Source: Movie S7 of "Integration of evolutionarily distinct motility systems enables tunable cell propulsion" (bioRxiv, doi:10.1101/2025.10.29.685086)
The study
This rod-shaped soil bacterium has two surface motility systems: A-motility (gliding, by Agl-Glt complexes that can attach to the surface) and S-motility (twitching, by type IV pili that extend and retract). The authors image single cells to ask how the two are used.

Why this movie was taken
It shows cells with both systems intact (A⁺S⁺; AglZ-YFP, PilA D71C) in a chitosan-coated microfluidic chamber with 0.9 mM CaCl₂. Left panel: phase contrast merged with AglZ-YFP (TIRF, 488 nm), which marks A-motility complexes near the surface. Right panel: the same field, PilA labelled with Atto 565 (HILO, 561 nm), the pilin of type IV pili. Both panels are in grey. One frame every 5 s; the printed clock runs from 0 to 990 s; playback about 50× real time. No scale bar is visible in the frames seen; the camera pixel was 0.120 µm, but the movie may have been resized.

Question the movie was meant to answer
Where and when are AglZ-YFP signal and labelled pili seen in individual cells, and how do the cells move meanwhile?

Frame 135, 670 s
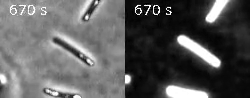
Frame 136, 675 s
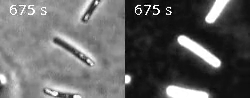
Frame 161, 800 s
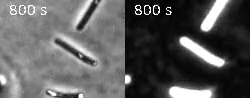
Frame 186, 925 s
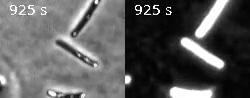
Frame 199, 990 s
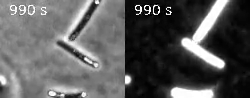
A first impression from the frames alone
A second cell relights AglZ-YFP where its pole left a cluster. Seen: the pole carries a bright cluster at about 640-680 s, which dims to a remnant by about 745 s. From about 820 s a spot appears at the same substrate position under the body and stays there until about 980 s while the cell glides over it. Inference: with the similar event in the upper cell, this suggests that adhesion sites can be dormant and re-used. Chance assembly at the same place or a height change is still possible.

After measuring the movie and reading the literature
Fading gliding-motor cluster brightens again in place
In one gliding soil bacterium, a motor cluster left behind by the front end fades almost to nothing and then brightens at the same spot under the body; a faint signal probably stays there throughout, so this single event needs no re-use of an emptied anchoring site, though re-use is not excluded.

Re-use of an emptied adhesion site needs raw TIRF through the dim phase, a second adhesion label and photobleaching. None can be run on these files, so the cause is untested. What follows concerns one site in one cell.

Gliding Myxococcus cells anchor through clusters containing AglZ, which stay fixed on the substrate while the body slides over them. The first reader saw one site go dark and light again and proposed dormant, re-usable adhesions.

The return is there. The polar cluster at 645-665 s and the spot that brightens from about 810 s lie about one pixel apart or less, with under one pixel of drift, while the leading pole moves on by more than 20 pixels. The unmerged TIRF panel of Fig. 2a at 825 s shows the spot.

The darkness is less secure. The site falls from about 230 grey levels to 40-53, then rises to 111 at 830 s and 129 at 940 s. It stays 9-15 levels above the flanking mean in 5 of 5 printed gap frames, but by more than 4 SD in only 2 of 5. In point averages it beats every body point in f155-158 and f159-161, though hardly in f152-154. The merge hides weak signal: at 825 s Fig. 2a shows AglZ at this cell's leading pole, where the movie shows none. I favour one lasting cluster whose brightness dips for about 50 s (about 65%), by AglZ exchange or local height change. Gliding cells do change height, but a rearward cluster of the same cell stayed bright.

Movie S8 is mixed. Against my reading, 6 of 48 faded sites relit versus 4 of 128 shifted positions, and 1 of 10 versus 0 of 19 with a lower dark threshold. For it, none relit after longer gaps (0 of 20) or at higher thresholds (0 of 30). New spots start 1.28 times as often near former sites, but not more at the exact position. Threshold flicker could give the excess, and the test is weak: short tracks, crowded cells, approximate masks.

In what I read, the paper does not discuss relighting. Its plot of the upper cell shows a static site of varying intensity whose track breaks and resumes nearly in place, and its tracker bridges ten missing frames. The nearest paper opened says motors join and leave static adhesions, so varying occupancy is expected. What is left as new is one example. Emptying and re-use (about 15%) and chance (about 15%) are not excluded.

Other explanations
1. True emptying, then reassembly at a remembered site (about 15%). For: position match; S8 6/48 against 4/128 and 1/10 against 0/19; 1.28-fold excess. Against: residual in the gap; 0/20 and 0/30 at stricter settings, though these samples are too small to exclude it.
2. Chance assembly of a new cluster there (about 15%). For: about 25 px of visible body, so a match within 1.5 px covers about 12% of it per former site (estimate); the event was picked after the fact; an earlier cluster of the same cell (axis position about 14, f117-126) did not return. Against: the residual bridging the gap.
3. Pure display, phase or codec artefact (about 5%). Against: the raw TIRF figure panel shows the spot. The apparent total darkness, however, is largely a display effect.
Within the best reading, a height change is one possible cause: gliding cells change height by about 90 nm (PMC6992375). Against it as a whole-cell lift: a more rearward cluster of the same cell stays bright through the gap. Untested.

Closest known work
Nearest opened: PMC11444678 (passages). It states that adhesion complexes look static while individual motors move, stall in one briefly and leave. Same: a stationary site with changing occupancy, so brightness fluctuation is expected. Differs: single AglR motors on agar; no site shown fading and recovering in what I read. Left as new: one AglZ-YFP example with a deep dip of about 50 s and recovery in place on chitosan, not a new mechanism.
PMC9120999 (opened, passages): review; transient association of inner and outer subcomplexes and re-association at the site. Model, no such event shown.
PMC6992375 (opened, passages): height changes in gliding cells; basis of the height alternative; no AglZ-YFP relighting in the passages read.
PMC4014417 (abstract only): elastic coupling to the substrate.
The five searches returned no abstract on adhesion sites re-used after going dark; older key AglZ papers were not returned or read.

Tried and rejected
Drift as cause of the coincidence: rejected, under 1 px. Frozen frames as cause of the relighting: freezing exists but does not account for the 810-830 s rise. First spot-window measurement picked up the phase halo in the gap; replaced by a fitted body-axis profile, which does recover the obvious bright cluster. S8 return test: mixed and weak; 1,930 short static tracks is implausibly many, mask registration was approximate and crowded cells were included, so its zeros do not count as strong negatives and its excess does not count as a strong positive. S6 and S1 were viewed but not used for a return test.

